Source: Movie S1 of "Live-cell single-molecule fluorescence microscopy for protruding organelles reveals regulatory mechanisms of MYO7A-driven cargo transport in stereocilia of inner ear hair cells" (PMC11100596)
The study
The authors use a dual-view light-sheet microscope (diSPIM) to follow single fluorescently labelled proteins in stereocilia, the F-actin-based protrusions on the apical surface of hair cells, in explant cultures of mouse vestibular sensory epithelia. Their main interest is how myosin motors travel there.

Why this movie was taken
It is a control recording made while setting up the method. A live vestibular hair cell (mouse, postnatal day 2) expresses HaloTag fused to human β-actin, sparsely labelled with 0.01 nM JFX554 HaloTag ligand, so that only a few of the tagged molecules fluoresce. Single panel, inverted greyscale: darker means more JFX554 signal. Any magenta circles are authors' marks on example spots. One plane every 1 s, 100 ms exposure, 561 nm laser, 37 °C; clock 0 to 499 s. Scale bar 5 µm.

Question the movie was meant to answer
How do individual labelled actin spots behave over time, in position and in brightness?

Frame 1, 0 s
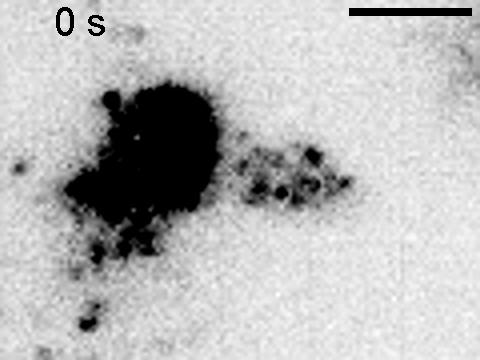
A vestibular hair cell senses head movement through stereocilia, apical protrusions built on parallel, crosslinked F-actin with barbed ends at the tip. Live imaging elsewhere shows stable cores with actin turnover restricted to the tips (PMC4411292), so a core is a fixed, polarised track for motors. The file is listed as the actin control, but the paper's files appear to run S10, S11, then S1 to S9. File 9 has the 0.3 s interval unique to Movie S7, and file 3 behaves like the actin control: its marked spots hold within about 0.25 µm before vanishing. This recording is therefore almost certainly Movie S10, so the spots are a HaloTag-tagged MYO7A motor fragment (HMM) whose C-terminus is linked by AP21987 to an F-actin anchor. The test is whether anchoring lets MYO7A move towards the tips.

At the start, the cell body is saturated, so single motors cannot be read there. The tapering projection, about 5 µm long, is most likely the hair bundle. Its separate spots over a faint haze probably report motors held on the cores, some overlapping; unbound ones should blur away. Spots around the cell are of uncertain origin, and motion cannot yet be judged.

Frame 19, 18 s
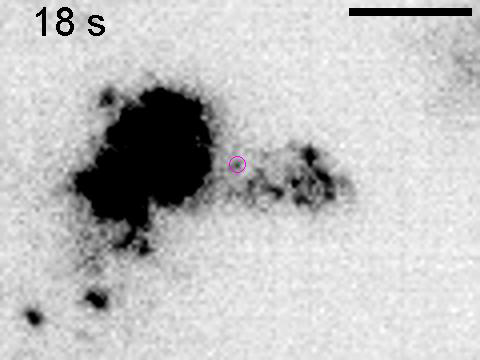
Within the hair bundle, labelled motors are held in place over these seconds. The authors' circled spot at the bundle base, marked from 8 s, stays within about 0.1 µm through 18 s. Freely diffusing protein would leave that spot in milliseconds, so this MYO7A is probably bound to a core, through its motor head, its actin anchor or both. It looks fainter at 18 s, but with a signal this close to the background, that shows neither partial bleaching nor release. The strong spot on the bundle's flank also persists, whereas many others change brightness between frames, from bleaching, dye blinking, overlap or focus, and the lower half of the bundle is sparser.

By contrast, the bright clusters beside the cell body rearrange within seconds, and another sits farther out at 18 s. Too bright for single dyes, they are probably mobile vesicles or debris carrying dye or labelled motor, not motors on stereocilia cores.

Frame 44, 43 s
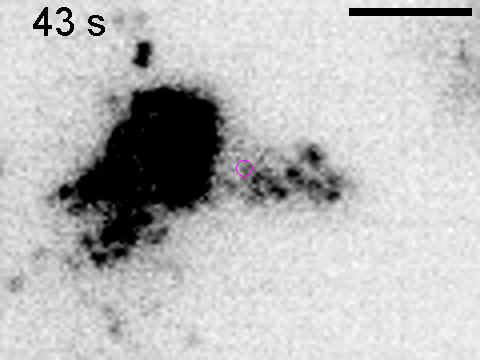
The circled motor begins to shift towards the bundle tip while its neighbours stay fixed. It is bright and stationary through 28 s, then its starting place goes dark. From about 32 s a weaker spot lies roughly 0.2 µm tipward, and by 43 s it is about 0.3 µm from the start. The strong flank spot, a distal lower-edge spot and another near the far end move only about 0.1 µm from 18 to 43 s, so drift of the whole bundle explains little of it. A short advance of anchored MYO7A is possible, but the signal is so weak after 29 s that poor localisation or a dim neighbour replacing a bleached one would look similar.

Most of the bundle's motors thus remain locked to the cores, as expected when a head and an actin anchor both hold on, and only one shows any shift here.

Beside the cell body, clusters regroup within seconds and a compact particle appears on the opposite side by 35 s, strengthening the view that these are mobile dye-carrying compartments or debris.

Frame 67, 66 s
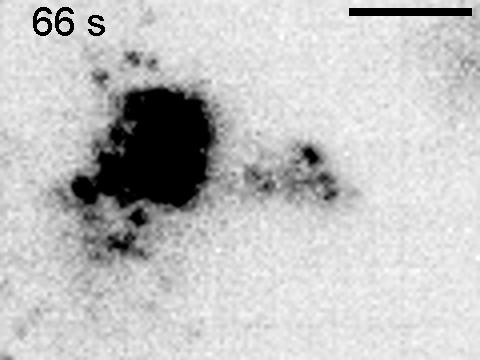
The marked MYO7A advances towards the stereocilia tips, then stops. Between 43 and 46 s its spot shifts about 0.4 µm tipward to a place that had been dark, and holds there to 60 s while its original site stays empty. Over 52 s it covers nearly 0.8 µm, about 15 nm/s on average but in bursts between pauses, while the bundle's other spots shift by no more than about 0.1 µm. That is stepwise movement by one molecule, or less likely a fresh molecule appearing in line. Drosophila myosin-7a dimers walk at about 8 nm/s in vitro (PMC7835385), so a burst this fast may instead be release, a short diffusion and rebinding nearer the tip.

The mark ends after 60 s, but signal remains there through 66 s, so neither bleaching nor detachment is shown. The flank spot still holds within about 0.1 µm, and mid-bundle spots thin out.

Outside the bundle, the compact particle separates into several fainter ones, and the cell's ragged flank recedes around a round particle, consistent with clustered vesicles or debris moving or leaving the plane.

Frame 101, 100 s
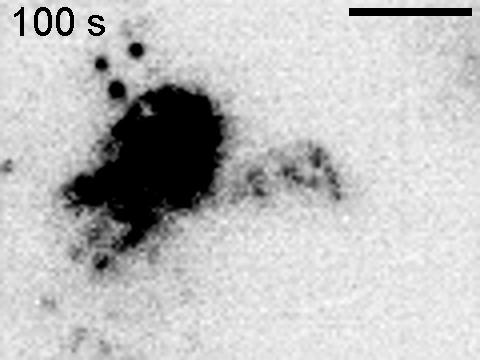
The bundle is losing its brightest signal while its motors stay in place. The strong flank spot holds its brightness and position through about 83 s, then flickers and weakens, and is one modest spot among several by 100 s. That suggests several overlapping dyes bleaching or blinking, perhaps with a focus change; it is not a clean one-step loss. The spot ends about 0.2-0.3 µm farther from the cell body, but the pattern of bundle spots as a whole shifts the same way by about 0.2 µm, so slight movement of the cell or tissue is likelier than motors travelling along the cores. A motor that advanced like the earlier marked one would leave its neighbours behind, and none is seen to do so here.

Lower-bundle spots strengthen again at 72 s and 83 s, so the thinning at 66 s was at least partly reversible.

Outside the bundle, three compact, round particles sharpen by 100 s, and below the cell body a bright band forms by 83 s, separates, then rejoins. Probably vesicles or debris moving through the plane, these rearrange by micrometres within seconds, unlike the motors in the bundle.

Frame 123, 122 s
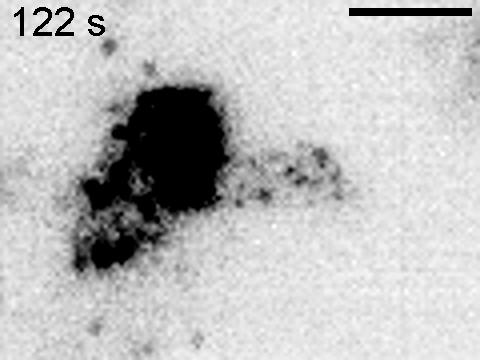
The stereocilia still hold their labelled motors in place. The spot at the distal lower edge can be picked out throughout, within about 0.2 µm, and the mid-bundle and lower-half spots also keep their positions, although their brightness flickers. The small net shift is shared across the bundle, so slight tissue movement is the likeliest cause. The flank signal now resolves into two neighbouring spots, supporting the idea that several molecules made up its early brightness.

For the motor this stillness is expected: with its tail anchored to F-actin, MYO7A can bind firmly without going anywhere. It also says something about the track. In filopodia, actin flows toward the cell at roughly a micrometre per minute; the same flow here would have carried anchored motors about 0.4 µm toward the base in this interval, and nothing shows it. Turnover over hours would be undetectable, so these frames exclude fast flow but not slow renewal.

Outside the bundle, the three round particles regroup, one touching the cell body by 107 s, and only faint particles remain by 122 s. Leaving the plane is likelier than bleaching, fitting mobile vesicles or debris.

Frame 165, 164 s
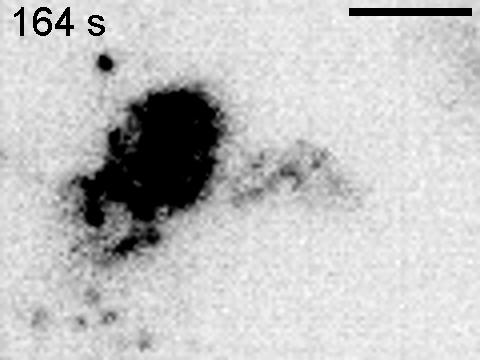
Several motors' dyes go out while the rest of the bundle stays put. The spot at the distal lower edge, followed since early in the recording, disappears within about 2 s near 127 s, whereas the flank spot about 1.5 µm away persists. An abrupt, local loss fits a dye bleaching or going dark, as expected for one or very few molecules; detachment of the motor would look the same. One of the two flank components fades at 131-138 s and a strong spot in the lower half fades at 136-143 s, both more gradually. The mid-bundle spots hold within about 0.1-0.2 µm.

The bundle's far half dims much more than its base and its edge becomes a haze, so a slight focus or tilt change probably adds to the bleaching. No spot advances towards the tips in a way its neighbours do not share.

Outside the bundle, a faint particle intensifies by 150 s, then seems to drift about 0.5 µm in 14 s, while the lower cluster breaks into compact particles by 157 s. This fits mobile vesicles or debris moving through the plane.

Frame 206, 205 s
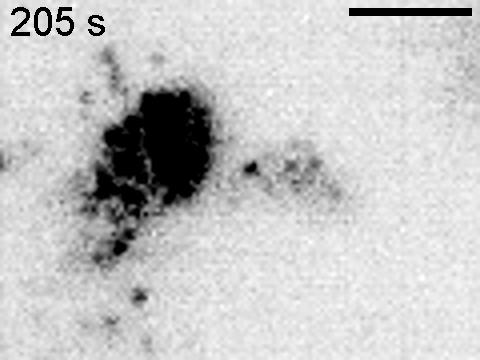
The motors keep their places, and the main change is in brightness at the bundle base. There, a spot visible at 171 s is faint at 178 s, present at 184–191 s and faint again at 198 s, then flares from 199 s and is the bundle's strongest by 205 s, all within roughly 0.2 µm. A site that dims and recovers probably holds bound MYO7A whose dyes blink or shift in focus, and at its brightest it is likely to contain more than one labelled motor, perhaps including a new arrival from the cell. The far-end spot shifts about 0.2-0.3 µm toward the cell, as does the bundle pattern as a whole, so this is movement of the bundle rather than of motors. Lower-half spots fade after 191 s.

Beside the cell, the compact particle looks paired by 178 s, becomes a chain and fades by 205 s, fitting clustered vesicles or debris leaving the plane. Gaps and lobes inside the cell body at 198–205 s suggest that some of its signal comes from packed, mobile compartments rather than an even pool of motor.

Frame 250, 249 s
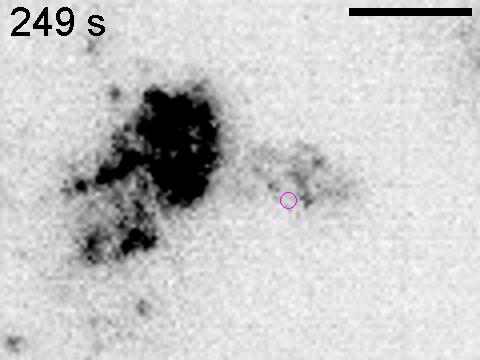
A labelled motor at the bundle base moves towards the tips in steps. The bright basal spot, marked from 209 s, holds until about 214 s. A spot then appears some 0.5 µm tipward, shifts by 219 s to about 0.9 µm from the start, and fades after 221 s. A weaker spot stays at the origin, at roughly half the former brightness, so the site probably held at least two labelled motors and one left. The bundle's other spots shift by under 0.1 µm meanwhile, so drift is excluded. MYO7A released and recaptured nearer the tip, or stepping in bursts, would look like this; a chance succession of neighbours is less likely.

A dim spot marked on the lower flank holds from 240 to 248 s. At 249 s its place is dark and a brighter spot has appeared about 0.8 µm tipward, where there was none a second before. This could be a second jump or a new arrival.

The upper-edge spot stays within about 0.2 µm and the bundle is fainter overall. Outside, a compact particle shifts about 1 µm toward the cell by 227 s, then fades, while the cell body's lobes draw into a narrow arm, probably moving compartments or debris.

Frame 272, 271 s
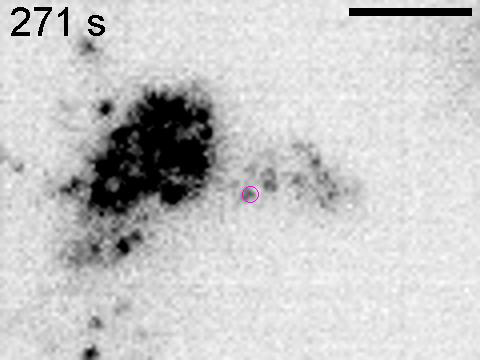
The marked lower-flank motor holds its new place, then its signal goes out. The spot that appeared at 249 s stays within about 0.1 µm through 257 s and is gone at 258 s while its surroundings persist. Only weak signal, best at 261 s, lies about 0.6 µm farther tipward under the mark. The 249 s handover therefore stands out most clearly: the old site was dark as the new one lit, with no second in which both were bright. The new spot is about twice as bright, however, so arrival of another molecule is not excluded. The final stretch of the path is doubtful.

At 263 s a different labelled motor appears at the bundle base. It shifts roughly 0.3 µm tipward in its first few seconds while other bundle spots stay put, then mostly pauses as its brightness fluctuates to 271 s. Entry from the cell body followed by binding is the simplest reading. Meanwhile, the upper-edge spot keeps its place to about 0.1 µm.

The cell body's gaps and lobes open, separate and rejoin, consistent with mobile compartments moving through focus.

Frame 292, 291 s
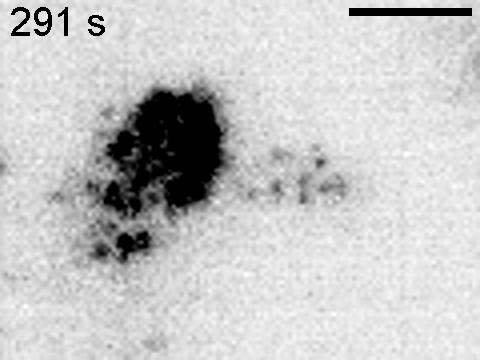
The newly marked motor at the bundle base pauses, then jumps towards the tips. Its spot stays within about 0.1 µm through 278 s and brightens at 274 s, so its dimness at 271 s was not permanent bleaching. At 279 s that place goes dark and a spot appears about 0.5 µm tipward, where there had been nothing, and lasts three seconds. The bundle as a whole barely moves, so this is a displacement of one molecule or an improbably timed exchange between two. Half a micrometre in about a second is far faster than the steady walking of Drosophila myosin-7a dimers in vitro, about 8 nm/s (PMC7835385), so release, brief diffusion and rebinding is the likelier route. From 282 s the spot is gone, while a stationary neighbour just tipward strengthens; it may have joined that site, bleached or detached.

The upper-edge spot keeps its place to roughly 0.2 µm, still held on its core.

The cell body's far flank breaks into clusters. Below it, one compact particle stays within about 0.3 µm despite turning diffuse, round, then paired, so some of these probable vesicles or debris may be tethered and changing through focus.

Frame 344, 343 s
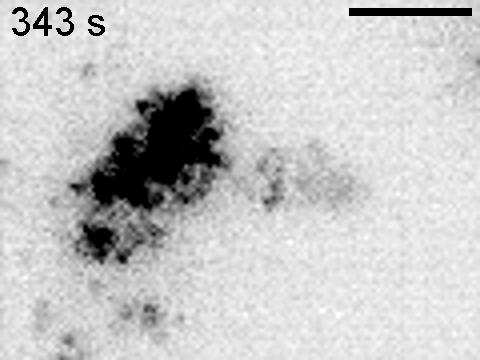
The motors show no directed movement, but one long-held site finally goes dark. The upper-edge spot, in place within about 0.3 µm since the start of this interval, disappears within about 2 s near 321 s and does not return. A mid-bundle spot less than a micrometre away keeps its place and brightness through the same seconds, so defocus is not the cause. Loss of the last fluorescent dye is the simplest explanation, though release of the motor would look the same. An anchored MYO7A can thus stay at one site for minutes.

Toward the bundle base, a group of spots stays within about 0.3 µm from 317 to 334 s and forms a short column by 343 s, while the tipward half is reduced to haze, so defocus or tilt probably adds to bleaching there.

The saturated cell body changes far more. It narrows from a rounded to an oblique mass, and its lower margin opens into a mesh by 334–343 s. The cluster below links to it at 308 s, thins by 326 s, then re-forms a compact particle that holds for 9 s. Mobile compartments crossing the plane remain likeliest, perhaps with some bleaching.

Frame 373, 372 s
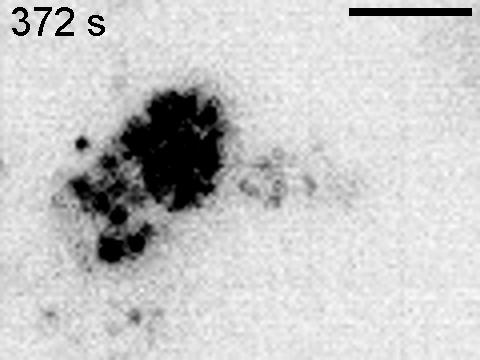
The stereocilia keep a basal group of labelled motors in place, and they recover some signal that seemed lost. The lowest spot of the 343 s column lies within about 0.2 µm of its earlier place at 372 s, and its neighbour in the middle of the column holds as well, although both brighten and fade. Fine spots re-emerge in the tipward half around 358-367 s, and one stands out mid-bundle at 372 s. The haze at 343 s was therefore partly reversible, favouring focus and blinking over permanent bleaching or motor release. No spot shows sustained tipward movement, so the anchored state again dominates.

The cell body's oblique arm persists to 362 s, then breaks into separate round particles by 372 s, while the cluster below splits in two. A lone particle at the cell's flank sharpens within 5 s where a faint patch lay, within about 0.4 µm, as expected for a body entering focus. Discrete particles strengthen the reading of packed vesicles or debris, probably dye-laden endosomes or lysosomes, though nothing here identifies them.

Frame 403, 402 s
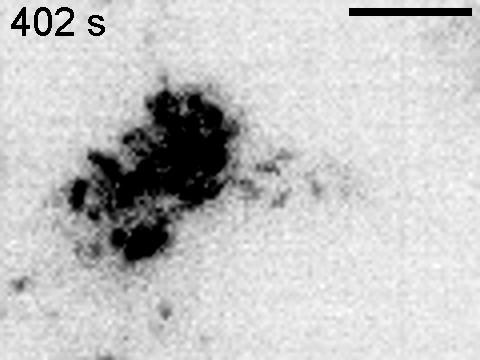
A motor site at the upper bundle base becomes the bundle's brightest. The spot, weak at 372 s, strengthens from about 377 s and stays within about 0.2 µm through 388 s. It is weaker by 392 s, when a second spot lies some 0.4 µm tipward. A labelled MYO7A arriving from the cell and binding fits the rise, but a change in focus would too. The later pair could be a short advance by one of two motors or simply a neighbour becoming visible. Beside it, a mid-column spot in place since before this interval fades out within about 3 s around 377 s, probably by bleaching or entering a dark state. The lower basal spot keeps its place to about 397 s, so most motors remain fixed.

The cell-body mass breaks at its rim into discrete round bodies by 387-397 s, strengthening the reading of packed vesicles or debris. Two hold their places for at least 5 s, so some are confined. The cluster below fuses visually by 377 s and separates again at 402 s, suggesting overlap rather than membrane fusion. The lone flank particle vanishes by 377 s; one reappears within about 0.4 µm at 387 s, consistent with focus changes.

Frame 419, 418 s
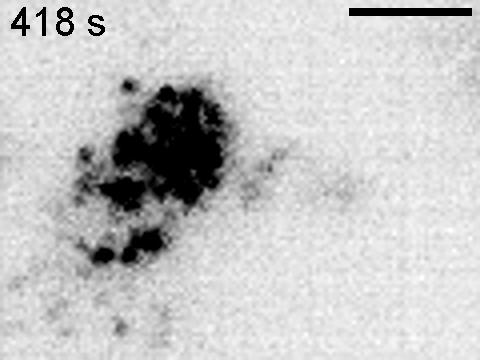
The motors at the bundle base hold their places, and none is seen to advance. The upper basal pair remains recognisable within about 0.3 µm and is still two separate spots at 411-417 s, as expected for anchored MYO7A, while its neighbours fade. A mid-bundle spot is visible at 405 s, weakens at 407 s and strengthens again by 410 s, about 0.4 µm closer to the cell, which roughly cancels its tipward shift at 402 s. Slight movement of the bundle or confusion with a neighbour fits better than transport. It cannot be followed from 413 s and only haze remains there by 418 s. Blinking, bleaching and defocus could each end it, so neither one-step loss nor release of the motor is established.

The cell-body mass opens a gap at 410 s that refills by 413 s, and the cluster below separates into a chain. One flank particle stays within about 0.3 µm from 405 to 418 s, while another sharpens above it, so these probable vesicles or debris include confined members as well as ones crossing focus.

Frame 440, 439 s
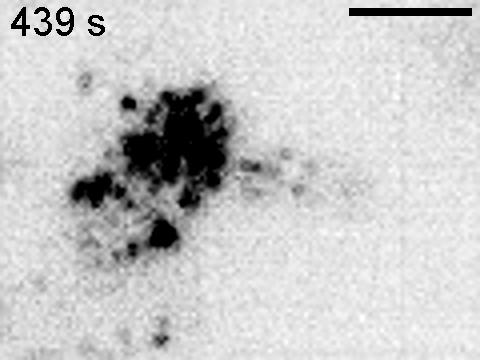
The stereocilia again hold labelled motors at the base. The upper basal spot, still strong, stays within about 0.3 µm from 422 to 436 s, and another nearer the lower edge emerges by 422 s and also keeps its place despite flicker. At 439 s the strongest signal there is elongated and about 0.3 µm nearer the cell, which could be a shift or a neighbour brightening. Farther tipward, fine spots form a row at 432 s, and one stands out at 436 s, so the 418 s haze was partly defocus or blinking, not lasting loss of motors. Nothing travels steadily towards the tips, as expected while most anchored MYO7A stays bound.

Outside the bundle, one cluster thins around a compact body that holds within about 0.3 µm from 425 s. A flank particle appears about 0.9 µm from its 418 s position by 422 s, then stays put while dimming and recovering. These probable vesicles can therefore be as still as the bundle's motors for about 15 s, so brief immobility alone does not prove binding to F-actin.

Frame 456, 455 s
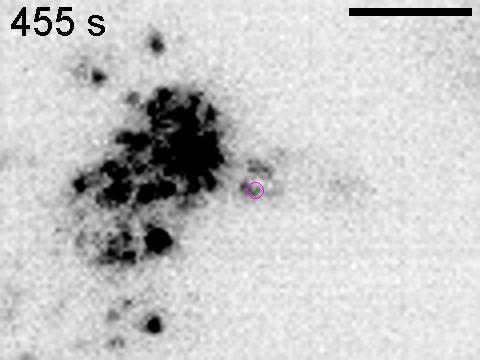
The stereocilia again hold labelled motors at the bundle base, although their brightness keeps changing. At the lower base, where only a weak signal lay at 439 s, a spot strengthens by 442 s and stays within about 0.3 µm through 455 s, with the authors' mark essentially still from 452 s. The upper basal neighbour also persists. MYO7A bound through its head or its actin anchor would behave this way, while blinking, bleaching, focus or release could explain the dimming. The mid-bundle spot is lost by 442 s, and the tipward half is only haze by 455 s.

Outside the bundle, the round body near the cell stays within about 0.3 µm, while a lower particle lies roughly 0.6 µm closer to the cell by 455 s. Whole-tissue drift cannot explain both; slow compartment movement could, though the moving particle begins beside a fainter partner and their blending may exaggerate its shift. The cell body joins the neighbouring cluster by 442 s, then opens into a mesh, consistent with packed compartments crossing focus.

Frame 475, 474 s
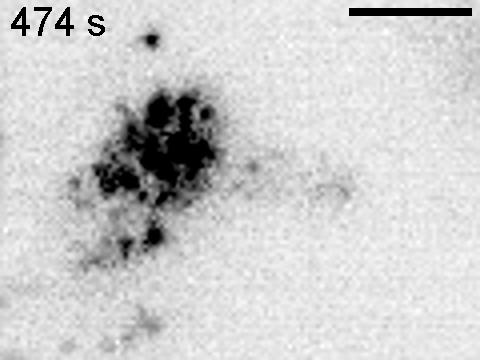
The marked motor at the bundle base advances towards the tips against the bundle's own movement. It is clear at its basal place at 458 s, weakens at 459 s, and by 462-464 s lies on a compact spot about 0.6 µm tipward of its 455 s position, with little left at the start. That is about 0.07 µm/s on average, covered mostly in a few seconds. The upper basal neighbour stays within about 0.2 µm, and the bundle pattern shifts slightly the other way. Anchored MYO7A stepping or rebinding nearer the tip fits. A switch between fixed molecules is not excluded, because signal reappears between the two places at 467-470 s. The mark has gone by then and only traces remain at 474 s, so bleaching, blinking, defocus and release cannot be separated.

Farther tipward, fine spots reappear at 461 s and some signal remains near the far end at 474 s, so that earlier haze was again partly reversible.

Outside the bundle, the top particle stays within about 0.3 µm, while its flank neighbour fades away and the round body shrinks by 474 s. Such unequal changes favour separate vesicles or debris crossing focus over uniform bleaching.

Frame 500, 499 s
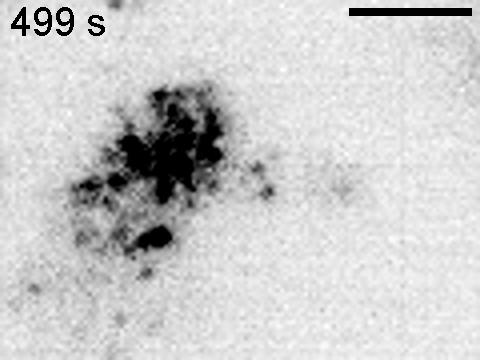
The stereocilia end the recording as most of it has looked, with labelled motors held at the bundle base. The upper basal spot persists to 499 s within about 0.2 µm despite flicker, best seen from 489 s, as bound MYO7A would. A stronger spot stands out beside it only at 499 s, too late to tell recovery from arrival. Fine tipward spots at 482 s are mostly haze by 499 s.

Outside the bundle, the round body enlarges again by 478 s and holds within about 0.3 µm, so its shrinkage at 474 s was reversible. The top particle dims, shifts roughly 0.4 µm and is gone by 491 s, probably leaving the plane.

Overall, most trackable motors stayed fixed for tens of seconds to minutes, and some went out abruptly. Five marked molecules near the base or lower flank shifted 0.7-1.4 µm, every one towards the tips, in jumps of roughly 0.3-0.8 µm separated by pauses. The anchored motor therefore seems to advance only occasionally and in bursts. The authors chose these examples, and a neighbour lighting up in line could mimic any one of them.

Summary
Stereocilia are built on crosslinked F-actin that is very stable except near the tips (PMC4411292), so they are fixed, polarised tracks for motors. The file was listed as the actin control, but the paper's other files and the marked movements identify it almost certainly as Movie S10: a MYO7A motor fragment (HMM) whose C-terminus is linked to F-actin. In this P2 vestibular hair cell, most trackable bundle motors stayed put for tens of seconds to minutes, apart from slow movement shared by the whole bundle. Five marked ones shifted tipward in jumps separated by pauses (8-60, 209-224, 240-261, 263-281 and 452-466 s). Brightness fluctuated, and some spots went out abruptly (about 127 and 321 s). Bundle signal above background fell to about a quarter by the end; bleaching probably dominates, with defocus adding loss in the distal half. Meanwhile, the saturated cell body opened into round bodies, and particles around it appeared, regrouped or left within seconds, probably vesicles or debris.

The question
For actin this file probably gives no direct answer, because the spots are almost certainly MYO7A; the actin control appears to be file 3, where marked spots hold within about 0.25 µm and then vanish. For individual spots here, position divides into two classes. Most are fixed: the bundle's spot pattern persists as long as in the actin recording and far longer than in the apparent free-HaloTag recording. A few move: the five marked spots covered about 0.8, 1.0, 1.4, 0.7 and 0.7 µm, averaging 15-68 nm/s, all tipward and beyond the bundle's own drift. The clearest is at 278-279 s, when one site goes dark as another appears about 0.5 µm tipward. The last part of the third track and the fifth track are less certain. Brightness often dips and recovers, so dimming need not be bleaching. The upper-edge spot was lost within about 2 s at 321 s while a nearby spot stayed bright, as for a last dye going out, although detachment would look alike.

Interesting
1. Marked motors jumped about 0.5-0.8 µm within one to a few seconds, far faster than the 7.7 nm/s walking of Drosophila myosin-7a with its partner in vitro (PMC7835385). Release from the actin anchor, brief diffusion and rebinding nearer the tip may explain this better than continuous walking. Confidence in tipward displacement is moderate, in mechanism low. Faster imaging, a motor-dead version, omission of the linker drug and blind tracking of all spots would test it.

2. The basal site marked at 209 s fell to about half brightness as a spot appeared tipward (214-221 s), as if one of two motors left. I have moderate confidence. Two-colour labelling of the motor would show departure directly.

3. Round bodies emerged as the cell-body signal broke up (372-397 s), and some nearby particles held still for about 15 s. They may be dye-laden endosomes or lysosomes, or MYO7A-bearing vesicles. I am moderately confident that compartments or debris are present, but not of their identity. Organelle markers, and dye on cells lacking HaloTag, would separate these.

